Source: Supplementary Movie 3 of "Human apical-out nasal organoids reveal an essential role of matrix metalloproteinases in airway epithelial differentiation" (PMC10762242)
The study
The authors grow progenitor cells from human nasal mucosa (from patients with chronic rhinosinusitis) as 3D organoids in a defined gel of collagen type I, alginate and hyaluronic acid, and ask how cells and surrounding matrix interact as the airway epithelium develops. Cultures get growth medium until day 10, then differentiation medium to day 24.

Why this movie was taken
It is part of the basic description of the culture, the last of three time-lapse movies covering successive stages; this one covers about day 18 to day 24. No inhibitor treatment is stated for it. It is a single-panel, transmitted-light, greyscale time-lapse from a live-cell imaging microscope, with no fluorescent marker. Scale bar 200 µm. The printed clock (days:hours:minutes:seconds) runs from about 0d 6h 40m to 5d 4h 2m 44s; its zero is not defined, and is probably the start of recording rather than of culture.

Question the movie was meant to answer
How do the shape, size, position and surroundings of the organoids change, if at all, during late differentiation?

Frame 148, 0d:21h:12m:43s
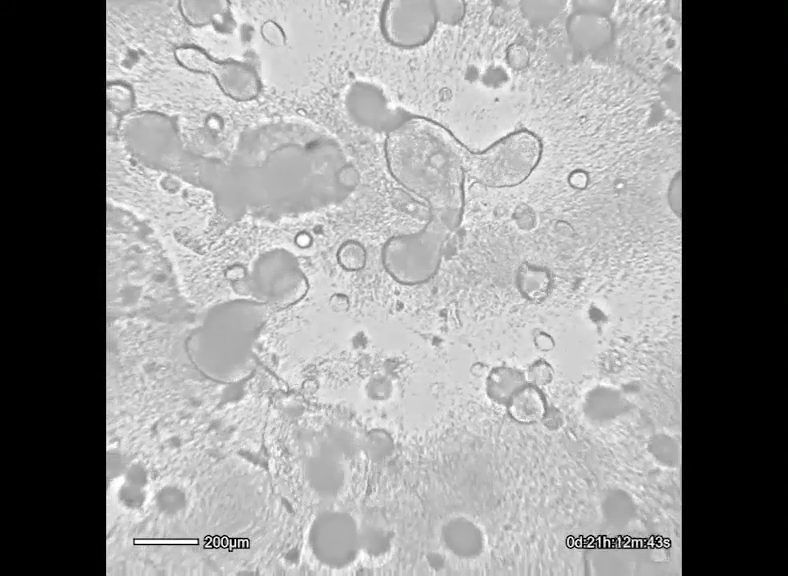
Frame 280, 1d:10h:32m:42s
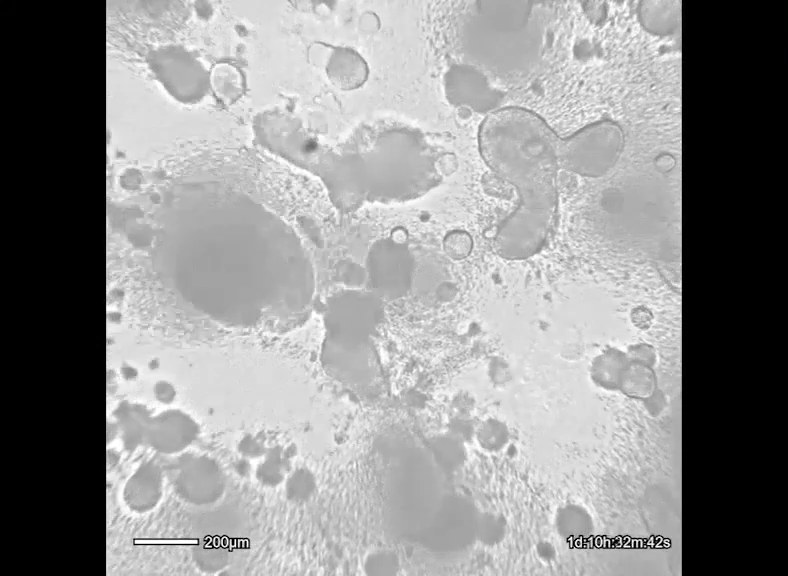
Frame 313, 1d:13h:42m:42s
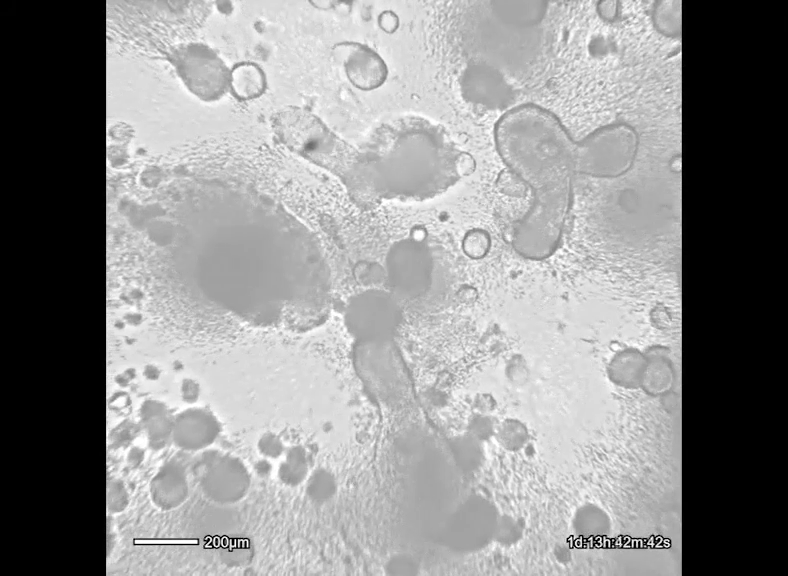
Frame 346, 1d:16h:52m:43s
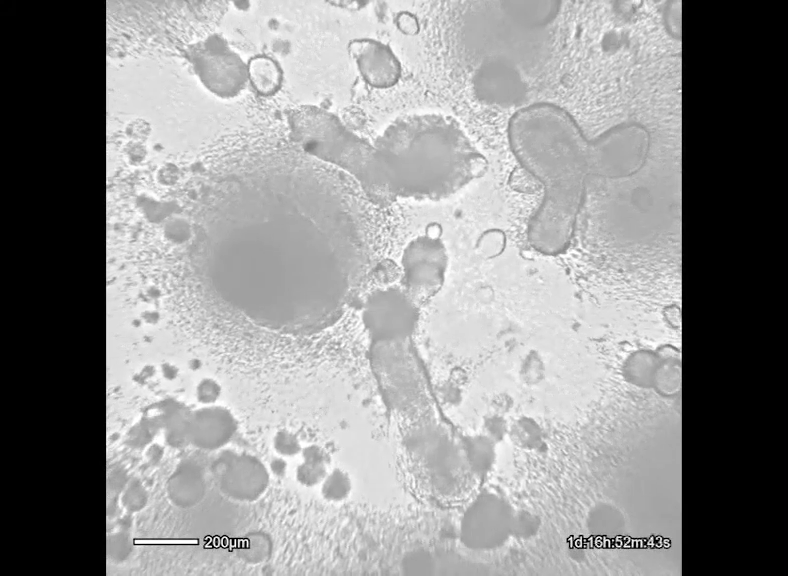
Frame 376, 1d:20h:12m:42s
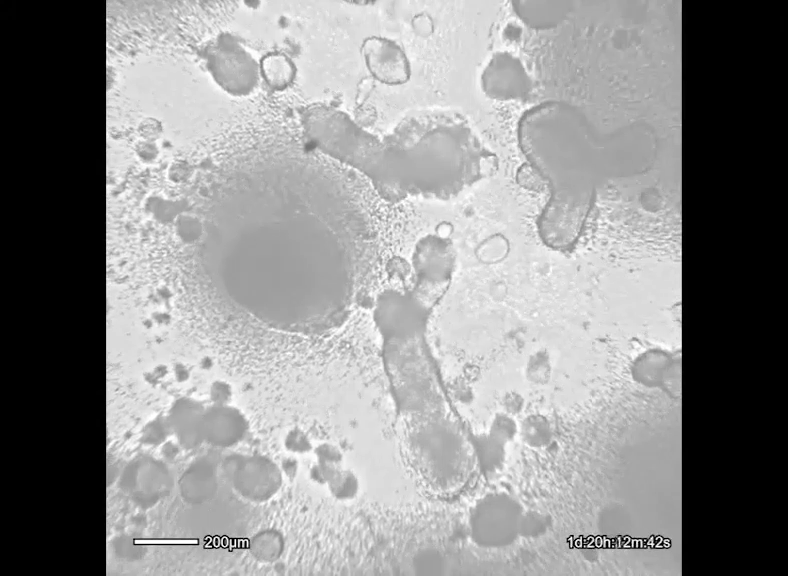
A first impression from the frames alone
A tubular organoid occupies the line where taut strands earlier linked two bodies. Seen: from about 13 to 21 h thin straight strands run from the grey organoid to a pale mottled body. From about 1d 12h walls run along the same line, and by 1d 16h one continuous contour encloses a tube roughly 500 µm long that persists for days. Established: in other epithelia, traction between neighbours aligns collagen into tracks along which cells extend. Inference: the strand may have guided joining into a tube. The notes treat the strand and the tube as separate episodes. The tube's final contour appeared with a focus shift, so gradual construction is unproven.

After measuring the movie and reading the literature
Organoid and pale patch appear to join
In one followed case, a human nasal organoid already connected to a pale spreading patch appears to become one tube with it, and the thin strand seen between them looks more like the narrowed remnant of that connection than a track that guided the tube, although neither cause was tested.

No collagen signal, cell label or z-stack exists for this movie, so no cause could be tested, and one strand-linked pair was followed. What follows separates what is seen from what is inferred.

A waisted nasal organoid ends as the top of a tube about 530 µm long without its head. The first reader asked whether taut strands seen earlier between it and a pale mottled body guided that tube. The strand and the tube are real. The order differs: from the first frame a broad tapering cone with two margins already joins the pair. By eye it narrows from about 90 to 40 µm and then looks like strands around frames 83-121. The strand was therefore not the first link.

Whether the strand marks the tube's line is not settled. With sphere s3 fixed, it lies about 86 µm from the later axis and 9 µm from the right wall, and its angle differs by 24 degrees. Fixing the organoid gives the same answer. Fixing sphere s2, which itself moves about 120 µm relative to s3, puts the strand's midpoint about 4 µm from the axis (arithmetic on). The tissue deforms, so 'same line' is neither shown nor excluded.

Meanwhile the pale body's hand-drawn area falls from about 13 to 5-6 x10^4 µm2, with small rises between frames 101 and 113 and after 235. By eye its margins move left, and the organoid's lower part extends toward it over frames 235-313. The closed lower outline then appears in a band-limited display or focus change, so the time of closure is unknown. At frames 150-225 contrast is too poor to prove that the early body is the tube's lower half.

In the same field a second pale patch condenses into an elongated organoid with no long strand. In Movie 2 one pale patch moves and changes shape but is not seen to make a tube. I infer, at about even odds, that such patches are epithelial sheets and that this one was drawn into its tethered organoid.

The paper reports merging at this stage and proposes basal-to-basal docking. The strand and patches were not found in what I read, but Supplementary Fig. 1 was not opened. Collagen-guided ducts are known in mammary cells, and airway organoids fuse into tubes. A guiding track is not supported here, and not excluded.

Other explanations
Rival 1, strand as a traction-aligned collagen track that guided the tube (about 15%). For: straight, spans the pair; alignment-guided ducts are known in mammary cultures; with sphere s2 as anchor the strand midpoint falls about 4 µm from the later axis. Against: a broad link precedes the strand; 24 degree difference in angle under the s3 registration and wall position with two of three anchors; one elongated organoid forms without a long strand. Collagen was never imaged, so it is not excluded.
Rival 2, a complete tube present at another depth and revealed by refocusing (about 15%). For: closed contour appears in one band-limited step. Against: organoid changes from round belly at frame 235 to straight-walled at 311 before that step, though a slower focus shift could contribute.
Rival 3, the tube's lower half is another body that drifted or rose into place (about 20%). For: position changes across s2 and contrast is poor at frames 150-225; s2 and s3 shift relative to each other. Against: margins seem to move in one direction by eye.

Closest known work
Nearest opened: PMC10762242 (source, passages read): reports moving and merging organoids in the same movie; not found there are the strand, the pale patch and this tube, with Supplementary Fig. 1 unopened.
PMC3972096 (passages read): mammary cells in collagen; aligned fibres accompany duct elongation, and long-range tension is said to let structures merge, citing Guo 2012 (not opened). Same: epithelium in collagen, elongation. Differs: collagen imaged and aligned with ducts; none imaged here.
PMC8097322 (passages read): mouse airway organoids placed in contact fuse into tubes. Same: fusion to a tube. Differs: engineered contact, floating culture.
PMC8450245 (passages read): human bronchial tubules with stromal cells. Same: airway tubes. Differs: stroma supplied.
PMC5364668 (abstract only): nasal epithelial sheets form apical-out spheroids. Same: sheet to 3D body. Differs: explants, no tethered organoid.
Left as possibly new: one tethered pale patch that seems to be taken into an organoid as a tube.

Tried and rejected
Strand as the first link: rejected, a broad cone is present from frame 1. Strand as the tube axis: weakened, not rejected; s3 and organoid anchors put it at the wall, s2 puts it on the axis (hand arithmetic on). Sudden closure as biology: rejected, it is band-limited display or focus change. Automatic tracing of margins by kymograph: left margin drifts, right margin not resolved. Template tracking of s3: within about 5 px of manual positions in the frames listed from 103 to 225, up to 15 px off later, so manual positions were used.

